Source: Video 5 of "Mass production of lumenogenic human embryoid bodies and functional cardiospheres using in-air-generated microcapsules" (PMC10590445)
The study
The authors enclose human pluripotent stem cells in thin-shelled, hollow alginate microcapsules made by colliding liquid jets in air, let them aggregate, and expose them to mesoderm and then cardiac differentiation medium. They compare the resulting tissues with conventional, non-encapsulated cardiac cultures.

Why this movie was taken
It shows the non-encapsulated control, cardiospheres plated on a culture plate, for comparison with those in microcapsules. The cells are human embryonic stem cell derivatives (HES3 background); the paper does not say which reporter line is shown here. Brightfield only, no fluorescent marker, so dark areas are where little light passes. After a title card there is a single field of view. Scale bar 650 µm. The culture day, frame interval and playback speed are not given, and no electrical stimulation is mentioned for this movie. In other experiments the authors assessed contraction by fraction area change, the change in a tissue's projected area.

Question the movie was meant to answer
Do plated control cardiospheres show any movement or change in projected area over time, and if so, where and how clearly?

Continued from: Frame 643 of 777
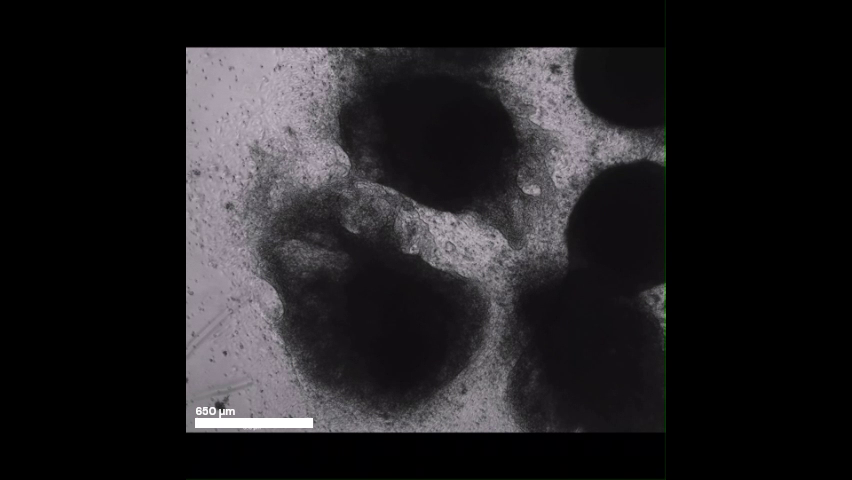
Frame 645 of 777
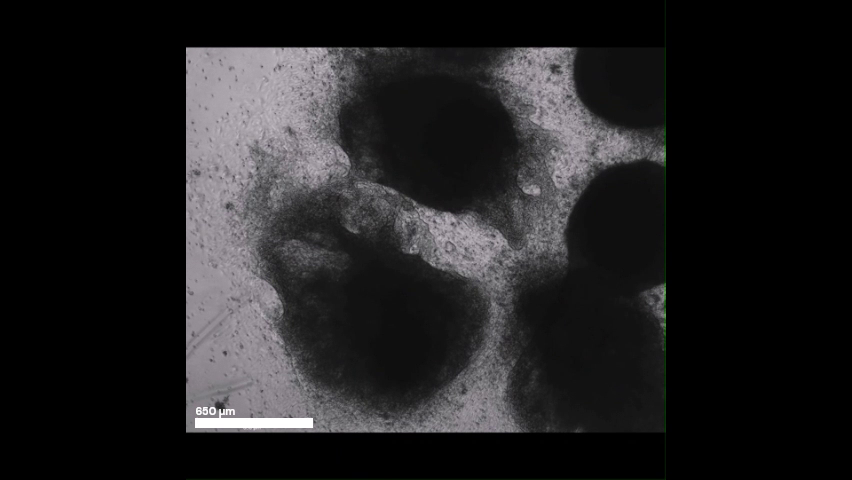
The large mounds are nearly at rest, and nothing new starts over these two frames. The lower mound and its dense neighbour keep the same gap across the thin cell layer, and the neighbour's fine-edged lower fringe stays in register with a dark clump in that layer. The change in tint and darkness spans tissue and bare dish while these edges hold still, so it comes from imaging and not from muscle thickening.

This is the quiet part of the cycle for the two mounds, after the beat that peaked near frame 613. Their muscle is presumably relaxed while the leading cells move slowly back toward threshold, though the electrical state cannot be seen in brightfield.

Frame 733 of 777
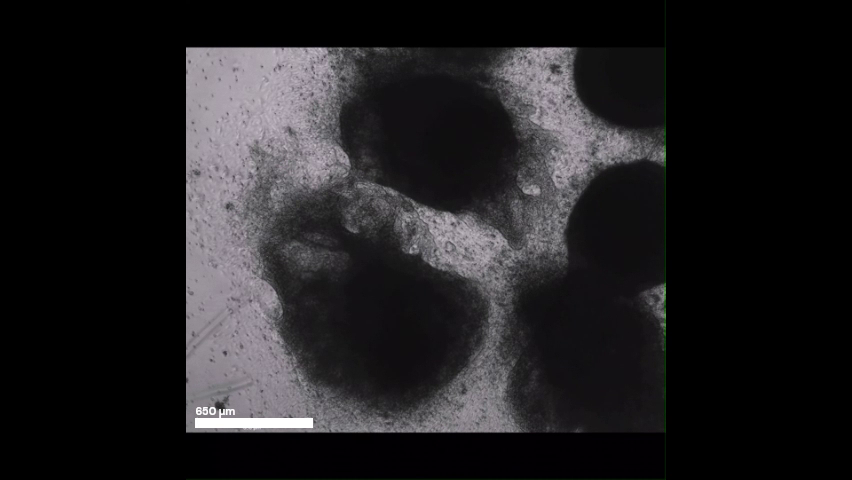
Two separate rhythms show in this interval. The dense body and the smooth-edged sphere touching it beat first: the dense body draws in from about frame 685, the sphere follows about six frames later, and the sphere's visible outline is smallest near 701, about 0.7% down in area. This comes about 308 frames after their earlier beat, with the same order, delay and size.

While the sphere is still relaxing, the two large mounds start their own third beat. The lower mound's window is tugged toward the open-side margin near frame 723, then swings about 15 µm inward by 733, so that a dark line divides its pale lobe from the main window. The lower mound is then about 0.7% down in area and the upper mound is still shortening.

The mounds' interval is now about 122 frames, after 136 before. Some variation between beats is usual for cardiomyocytes from human embryonic stem cells (PMC6773847). Each touching or bridged pair probably follows its own leading site, and the thin layer between the pairs probably lacks the coupled muscle needed to unite them.

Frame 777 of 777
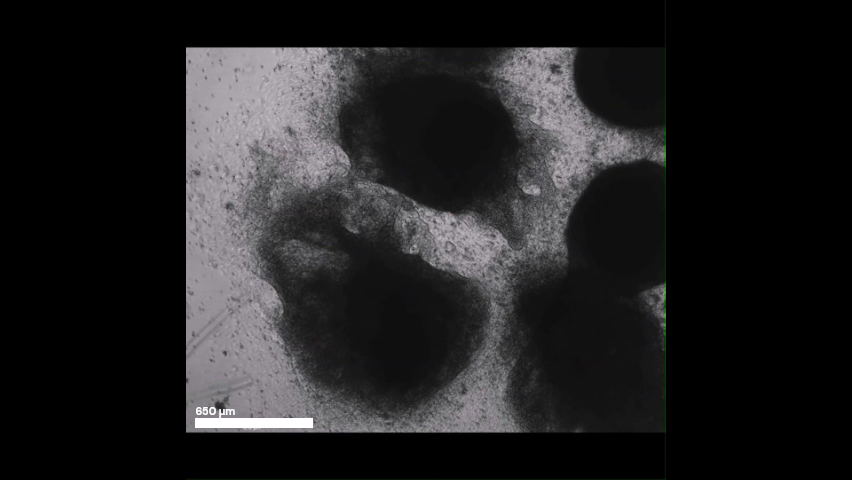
The two large mounds complete their third beat and relax. The lower mound's outline is smallest near frame 735, about 0.7% down in area, and the upper mound's near 739, about 0.4% down. The window tissue, about 16 µm from rest at frame 733, is 4 µm away by 747 and about 1 µm away at the end, so the fold that divided the pale lobe opens again. Movement reverses along the bridge and both margins, while the marks on the dish stay put. No further beat starts, and the corner sphere at the field edge has shown none at all.

Overall, the plated controls contract spontaneously but weakly in outline. The linked mounds beat three times at intervals of about 136 and 122 frames, and the dense body and smooth-edged sphere beat twice, 308 frames apart. Within each pair the delay is a few frames; between pairs there is no shared timing. Attachment to the dish probably holds the outlines nearly fixed while thin, less supported tissue moves most. Calcium and electrical activity remain untested.

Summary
These cardiospheres are aggregates of HES3-derived cells, probably a mix of cardiomyocytes and non-muscle cells. In such tissue generally, pacemaker currents and calcium release trigger sarcomere shortening, and gap junctions spread excitation between cells. Attachment to a dish can turn much of that shortening into tension.

Only frame numbers can be given as times. The title card lasts through frame 349; tissue is in view from 351, already attached, with dense mounds up to about 1.2 mm across in a spread cell layer. The two large mounds, joined by thin tissue, beat three times, with peak shortening near frames 477–481, 613–615 and 735–739. At the first frames they are already slightly displaced and easing back, probably the tail of an earlier beat. The dense body across the thin strip and the smooth-edged sphere touching it beat twice, near 387–391 and 695–701. Each beat shortens quickly, reverses more slowly and ends in a long tail. The corner sphere shows no movement above noise.

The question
Yes, the plated controls move, in small and repeated beats. Projected area falls by about 0.7% in the lower mound, 0.4% in the upper mound and 0.7% in the visible part of the smooth sphere, then returns. Movement is clearest in the thin window inside the lower mound, which shifts about 15 µm; mound margins move mostly 3–8 µm and the sphere's rim about 2.5 µm, while marks on the dish stay still. Frames 461, 475, 491, 613 and 733 show this best for the mounds.

The linked mounds share a rhythm, at intervals of about 136 and 122 frames. The lower mound leads the upper by about four frames at each beat. The dense body leads the smooth sphere by about six, with 308 frames between beats. The two pairs are not synchronised. Two or three beats cannot establish how regular each rhythm is, and without a frame interval there is no beat rate in real time. Encapsulated cardiospheres in the paper's second movie also twitch repeatedly, but scale and speed differ, so strength cannot be compared. Outline change says little about force in anchored tissue.

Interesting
1. Two rhythms run side by side. The pairs that touch or are bridged beat together; the pairs separated by a thin layer do not. That layer is pulled by the lower mound, 6–7 µm at its margin and almost nothing at the dense neighbour, so force crosses part of the gap without visibly triggering the other side. The separate timing is clear; a lack of coupled muscle in the layer is a guess. Calcium or voltage imaging while pacing one mound, and connexin 43 with troponin T staining, would test it.

2. Each mound beat begins with a small tug of the window tissue toward the open-side margin, before the large inward swing, and the window region moves before the far margins. A leading site nearby is likely but not shown. The upper mound stretches slightly before it shortens, so its trigger could be electrical or mechanical. Optical mapping before and after cutting the bridge, with contraction blocked by blebbistatin, would separate these.

3. Attachment does not simply predict beating. The two mounds with ragged outgrowth beat, one compact smooth-edged sphere beats and the other does not. The silent sphere may lack muscle, be between beats, or move unseen beyond the field edge. Longer recording, troponin T staining and traction force microscopy on a soft gel would show which. The pale pockets at the mound margins, one of which moves about 6 µm with each beat, could be cysts or gaps under lifted tissue; confocal sections would distinguish them.

